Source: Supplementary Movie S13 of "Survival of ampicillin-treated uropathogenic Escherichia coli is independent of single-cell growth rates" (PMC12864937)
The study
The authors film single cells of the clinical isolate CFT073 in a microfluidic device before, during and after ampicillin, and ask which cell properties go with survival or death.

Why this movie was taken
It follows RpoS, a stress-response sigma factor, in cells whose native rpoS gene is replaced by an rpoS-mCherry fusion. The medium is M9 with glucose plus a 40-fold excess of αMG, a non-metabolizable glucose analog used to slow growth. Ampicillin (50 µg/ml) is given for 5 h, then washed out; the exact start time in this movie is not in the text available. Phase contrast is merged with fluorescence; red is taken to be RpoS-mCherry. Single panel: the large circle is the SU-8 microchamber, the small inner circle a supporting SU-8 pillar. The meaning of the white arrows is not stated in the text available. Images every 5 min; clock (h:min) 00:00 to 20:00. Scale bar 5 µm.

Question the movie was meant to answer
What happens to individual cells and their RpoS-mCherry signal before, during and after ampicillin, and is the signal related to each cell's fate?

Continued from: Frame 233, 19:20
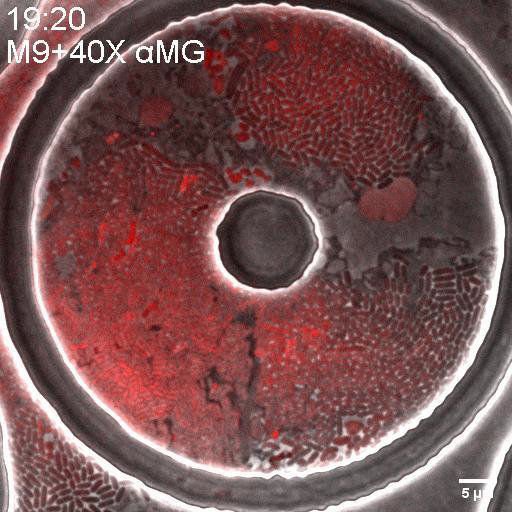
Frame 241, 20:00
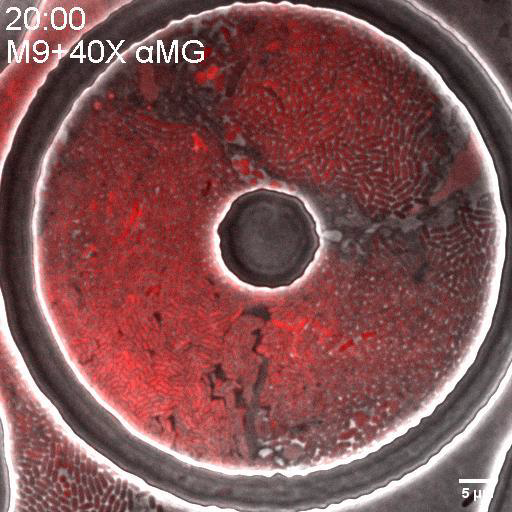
The recovered rods keep growing and now push with enough force to reshape the surviving giants. The upper-right colony closes most of its gap with the lower-right front, and the swollen cell between them deforms from a dented kidney shape at 19:40 to an elongated body at 19:45, then a wedge against the chamber wall by 20:00. It keeps its faint, even RpoS-mCherry, so its envelope is probably still closed but lacks a rigid wall. The round giant in the upper-left gap is likewise squeezed into a column. Neither divides.

RpoS-mCherry rises further in crowded interiors while the right-hand front stays dimmer, consistent with local slowing, though stacking remains possible. The bright lobed cells above the pillar are compressed without obvious division.

Across the movie, bright and dim cells both died. Low RpoS accompanied rapid growth before the drug and during regrowth. Three founders that can be followed back, two in the lower-left colony and the one below the pillar, were wall-damaged bodies with no rod shape, and just after washout their RpoS-mCherry was low to middling among the remaining cells, as was that of many cells that lysed. I therefore see no RpoS level that predicted recovery, although not every founder could be traced.

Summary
Ampicillin blocks peptidoglycan crosslinking, so cells that keep building wall lose the means to contain turgor. Before the drug, CFT073 rods doubled roughly hourly in αMG, and their initially high RpoS-mCherry fell about sixfold to a low, similar level by 02:40, faster than growth alone could dilute it, so probably with proteolysis. Ampicillin was present from 03:15 until washout at 08:20. Cells elongated, began bulging within about half an hour, and rounded mainly between 04:10 and after 05:00. Many kept dense cytoplasm as spheres or crescents, while RpoS-mCherry rose and diverged. Some lysed abruptly, such as the bright sphere lost at 07:35. After washout, crescents wrapped around pale, ballooning spheres, probably swollen periplasm, and lysis continued for hours. From about 10:00, a few rounded or lobed bodies divided irregularly into small dense bodies, which multiplied through 13:15–14:20 and became rods by 16:50. Their descendants filled most of the chamber by 20:00 and squeezed the remaining giants. RpoS-mCherry stayed low in fast-growing rods and rose in crowded interiors.

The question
The movie answers this partly. It clearly shows growth, shape loss, prolonged delayed lysis and recovery by a minority. RpoS-mCherry was low and similar among resolvable cells just before ampicillin (02:55), so no visible pre-drug difference marked survivors, though wall-hugging cells were unreadable. During exposure it rose unevenly (05:50–07:25), but bright cells lysed (05:50, 07:35), as did dimmer ones before and after washout. Three founders that could be traced back were neither the brightest nor the dimmest at 08:35: they lay between about the 20th and 60th percentile of 59 measured bodies. Regrowing cells were relatively dim (13:15–16:50), yet an equally dim filament disappeared by 19:20 undivided. RpoS therefore followed growth state better than fate. Three founders are few, and thickness, crowding and halo distort brightness, so a modest relationship remains possible.

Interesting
First, the giant cells may be envelopes with a hugely swollen periplasm. At 11:55, 13:20 and 14:10 RpoS-mCherry suddenly filled a previously pale sphere, and at 13:20 the total signal hardly changed, as if the inner membrane burst first inside a closed outer one. Wall-deficient E. coli in other work became large spheres with a vast periplasmic space (PMC7991099). I am fairly confident, though an internal vacuole is possible; periplasmic and outer-membrane fluorescent markers would distinguish them.

Second, rods regenerated from wall-damaged cells through irregular, L-form-like division. The main lower-left clusters and the colony below the pillar trace back to bodies that had lost rod shape during ampicillin, and the first lobe was shed at about 10:00. I am fairly confident of this descent, less so of the mechanism: whether the dividing bodies kept some wall is not shown. Similar division and return to rods was seen in E. coli after penicillin or cefsulodin, in hypertonic medium (PMC7991099). Fluorescent D-amino acids, FtsZ labelling and faster imaging would show when wall synthesis and septation resume.

Third, keeping rod shape did not ensure recovery: the dim lower filament outlasted ampicillin by some ten hours, barely elongating and never visibly dividing. Its RpoS-mCherry fell by about two thirds between 08:35 and 16:50 with hardly any growth to dilute it, so degradation, leakage or bleaching must explain the loss. It may have been dead or deeply arrested; I am confident of the non-division, not its cause. Membrane-potential dyes and an inducible reporter could test whether such filaments remain active.

